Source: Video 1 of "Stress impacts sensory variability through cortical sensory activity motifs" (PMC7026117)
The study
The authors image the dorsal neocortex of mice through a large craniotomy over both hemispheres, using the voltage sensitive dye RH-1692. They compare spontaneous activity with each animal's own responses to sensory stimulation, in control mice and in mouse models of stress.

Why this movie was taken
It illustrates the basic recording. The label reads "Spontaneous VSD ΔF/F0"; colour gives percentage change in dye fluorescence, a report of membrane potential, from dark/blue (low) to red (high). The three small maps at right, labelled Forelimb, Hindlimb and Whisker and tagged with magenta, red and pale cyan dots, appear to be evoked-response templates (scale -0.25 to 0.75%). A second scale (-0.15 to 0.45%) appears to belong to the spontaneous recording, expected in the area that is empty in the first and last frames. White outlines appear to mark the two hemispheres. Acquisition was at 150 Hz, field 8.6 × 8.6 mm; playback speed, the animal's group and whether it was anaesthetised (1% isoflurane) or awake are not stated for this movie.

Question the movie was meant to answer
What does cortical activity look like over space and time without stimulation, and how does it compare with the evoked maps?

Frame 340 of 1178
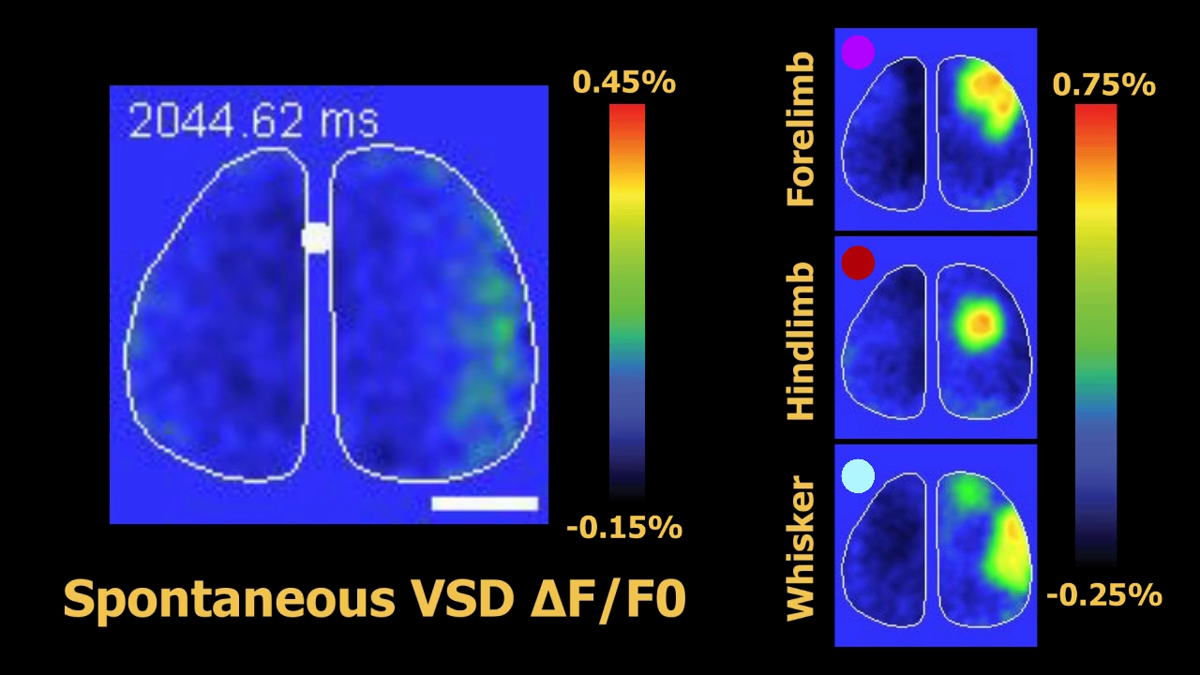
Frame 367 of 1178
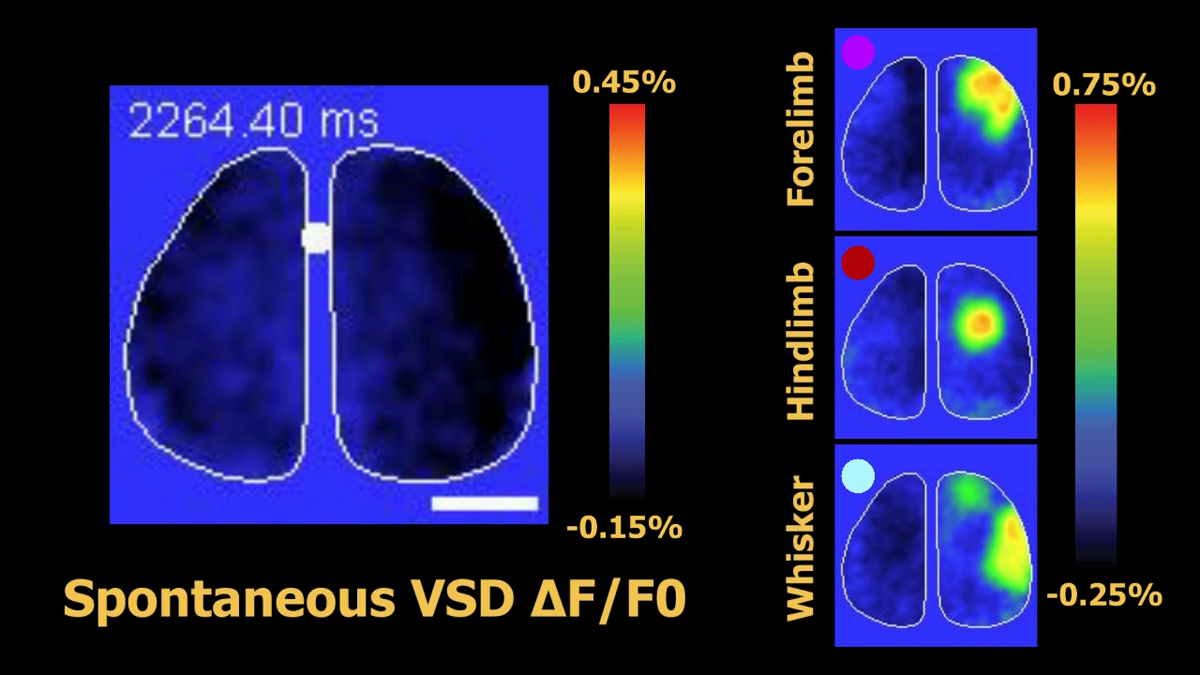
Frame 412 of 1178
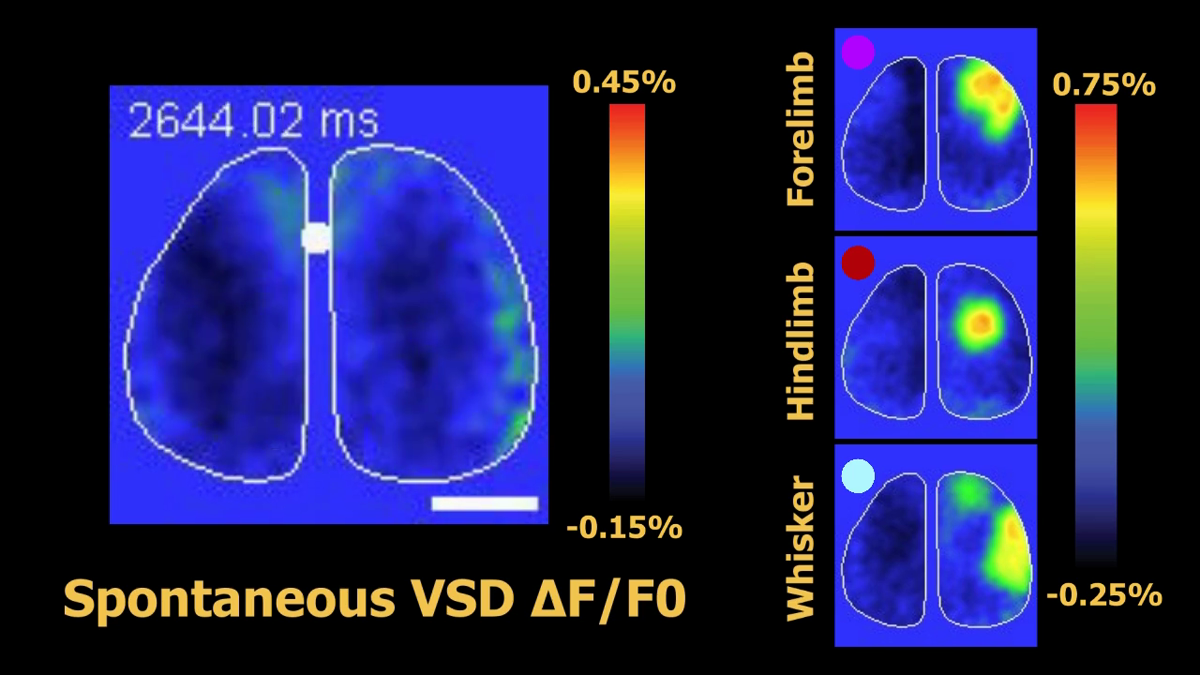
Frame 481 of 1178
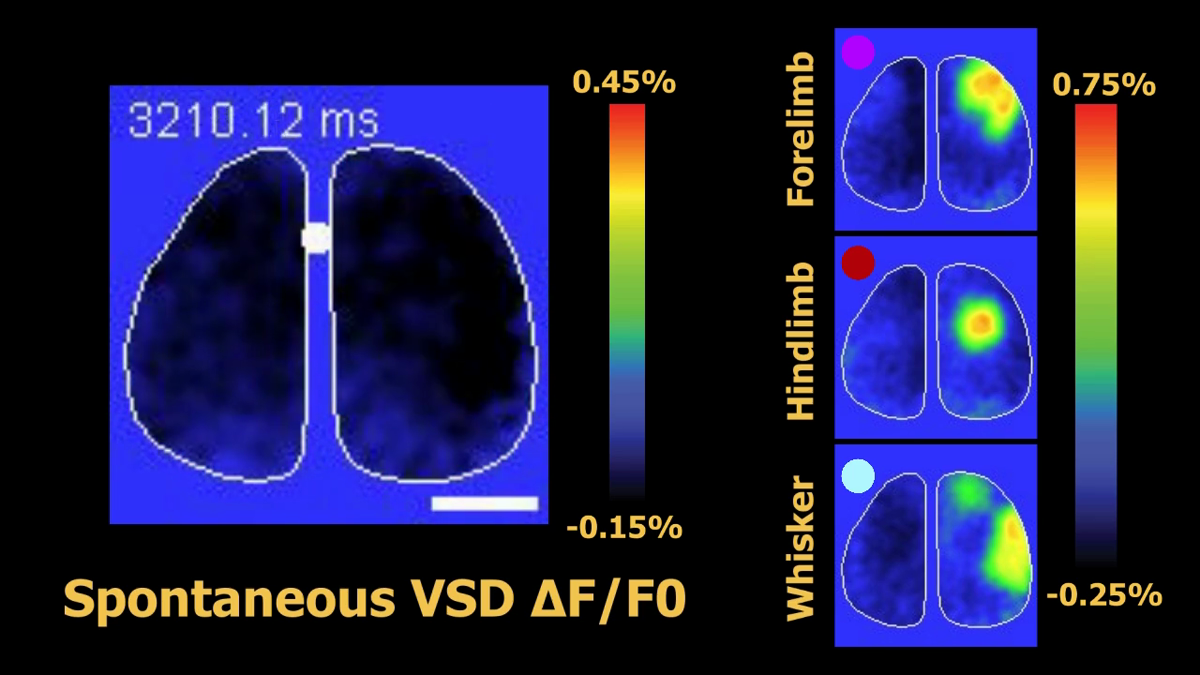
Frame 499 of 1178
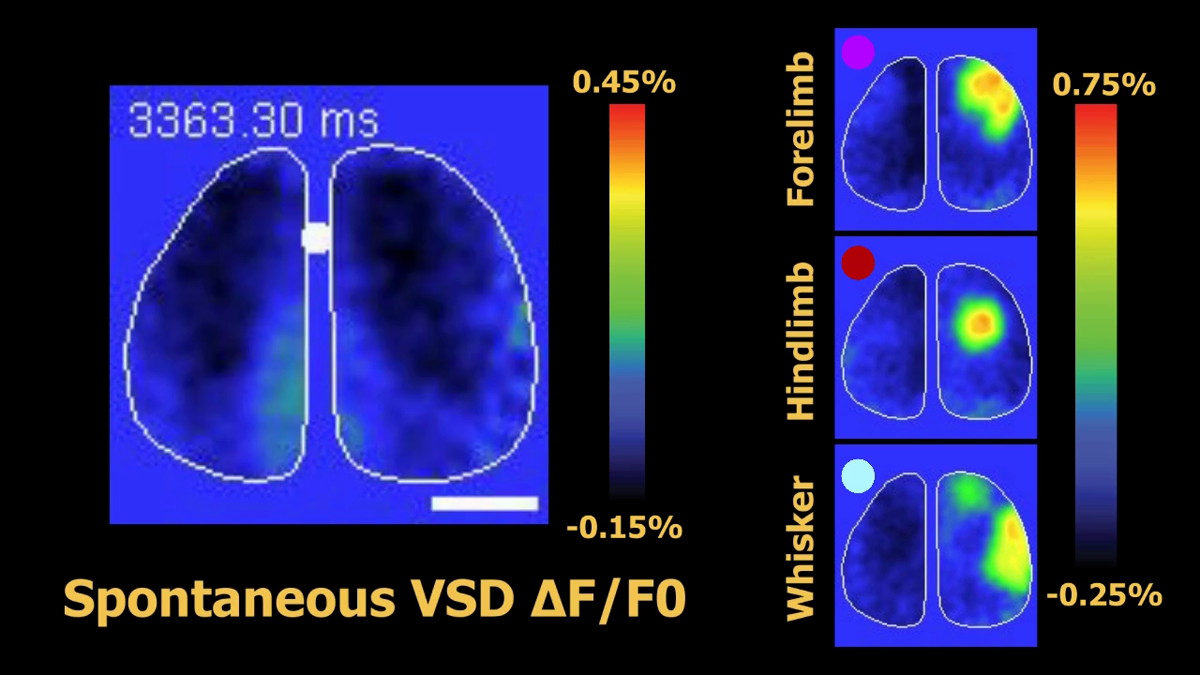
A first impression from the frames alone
The same mirror-image island stays low while waves surround it, then fills last and hosts the maximum. At 8724.60 ms (frame 1143) depolarization encloses a compact low island, clearest opposite the templates and with a partner across the midline. Gaps occupy nearly the same sites at 5707.62 ms (frame 781), and on the template side at 879.12 ms (frame 202). These waves entered differently: midline-led, front-led and posterior-led. A fixed site independent of direction suggests a local property, such as strong feedforward inhibition, higher threshold or dependence on late thalamic input, rather than just distance from the source. The peak later sits at or just ahead of these sites (frames 437, 673), so waves may converge inward on a sensory core. This could also generate hindlimb-like tags without hindlimb input.

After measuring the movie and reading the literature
Spontaneous brain waves often meet behind hindlimb area
In one mouse recording, six of nine large spontaneous waves closed in, on at least one side of the brain, on a spot behind the hindlimb touch area, but the spot is mostly where fronts from the wave's early zones would meet anyway, so no special local property is shown.

Large spontaneous depolarisations sweep both hemispheres about once a second here. The first reader saw a small low island that waves surround before it fills, and proposed that the tissue itself is slow.

The island is real. At frames 1141-1145 depolarisation encloses a low patch on the left, with a weaker partner on the right. A test requiring all sixteen surrounding directions to be higher makes frame 1143 the deepest case of the recording, 0.074% against a median of 0.017%.

The proposed cause fails its main test. I let each wave spread at uniform speed from the tenth to sixth of cortex that actually rose first (15%). That alone puts the site at the 96th and 99th percentile of local lateness on the left and right; the observed values are 97th and 96th. What remains after subtracting it, 13.5 and 5.5 ms, is only the 85th and 68th percentile, and recruitment is no slower there than elsewhere in the same wave (ranks 0.46 and 0.56). Fronts running along the midline, frontal cortex and flank meet in this part of the hemisphere.

How regular is it? The site lags its surround on average in 18 of 18 wave-hemispheres, by about 17 ms. Strict closing, later than every surrounding point by over 8 ms, occurs in 6 of 18, hence 6 of 9 waves, always on one side only; closing by any amount on both sides occurs in 3 of 9. Only 2 of 18 exceed the 16.6 ms sampling step. When the site is picked from the other eight waves, the held-out wave still lags on average (17 of 18) but closes strictly in only 4 of 18. So 'same mirror-image island' is too strong.

Other parts also narrow. The site is last only locally; far lateral or posterior cortex is often later. It holds the hemisphere maximum within 0.4 mm in 5 of 18 cases and reaches 90% of it in nine. Wave 973 leaves it low. Gain normalisation keeps it enclosed in 4 of 7 frames on the left and 3 of 7 on the right. Hindlimb tags follow three of six closing waves and one of three others, too few to connect them.

It lies on the posterior rim of the evoked hindlimb patch; trunk or parietal identity is inferred. Inhibition, threshold and thalamic timing are untested, and a modest local delay, especially on the left, is not excluded.

The paper does not discuss this, though Fig. 1d prints a similar dark island in another recording. PMC8055070 already reports preferred sinks and a bilateral somatosensory sink mode. What is new is only the position relative to one animal's hindlimb map: a modest new case of a known kind.

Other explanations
1) A local property (transient inhibition, higher threshold, late thalamic drive) delays this site. For: residual delay after geometry is positive on average (+13.5 left, +5.5 right ms); delay present with front/midline and posterior-midline entry; similar island in another recording. Against: residual ranks only 85th/68th percentile and speed excess is ordinary; strict closing fails in most held-out tests (2/9 and 2/9). Probability 0.2; not excluded.
2) Deeper troughs at a high-variance site, exaggerated by the 0.5-6 Hz zero-phase filter. For: the islands start low, and gain normalisation removes several (left 3/7, right 4/7 frames no longer enclosed). Against: half-rise latency ignores linear gain; delay does not correlate with variance (r=-0.14). Contributes to single frames; as the full explanation 0.1.
3) Vessel, stain or optical defect. Against: late amplitude often high, position moves, lows on both sides. The Fig. 1a vessel image shows no paired blemish but may be another animal. 0.03.
4) Colour-map or compression noise. Against: f1143 is the movie's extreme and lasts several frames. 0.02. Shallow islands of 0.02-0.03% elsewhere are within this noise.

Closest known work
Nearest opened: PMC8055070 (text only, its figures not viewed). Same: voltage imaging of both hemispheres in anaesthetised mice; sources, sinks and saddles recur at preferred locations similar across mice; SVD mode 5 is a bilateral sink (or source) in somatosensory cortex. Differs: 0.5-4 Hz phase-flow statistics; sources rather than sinks are tied to S1; no enclosed low island. Left as new: only the placing of an end point at the posterior rim of one animal's own hindlimb map, and the island as seen in raw frames.
PMC5401891 (opened): slow-wave motifs with somatosensory and visual origins; no late island in the passages read.
PMC7096182 (opened): medial-to-lateral activation around ripples, visual and auditory cortex latest; no convergent S1 site in the passages read.
PMC6814845 (opened): same dye preparation, outward flow after limb stimulation; no spontaneous sink in the passages read.
PMC8490437 (abstract only): colliding waves in S1, evoked and modelled.
Mohajerani 2013 is cited by these papers but was not opened and could hold similar frames.

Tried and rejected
Colour inversion from the drawn bar: large residuals, replaced. Latency from the first half-maximum crossing: unstable in waves 1151 and 661, replaced by the last upward crossing. Unthresholded island listing: many shallow patches elsewhere. Local variance as cause of delay: r=-0.14. Clustering p of 0.0005: withdrawn, because the site and area fraction were chosen after looking. Left-right delay correlation 0.84: not used as evidence for tissue, because geometry is mirror-symmetric too. Geometry null, local-speed test and leave-one-out were added; the first two lowered the local-property reading and the last weakened strict closure. Hindlimb-tag association: none demonstrable. Literature search for delayed trunk/parietal recruitment: no match.

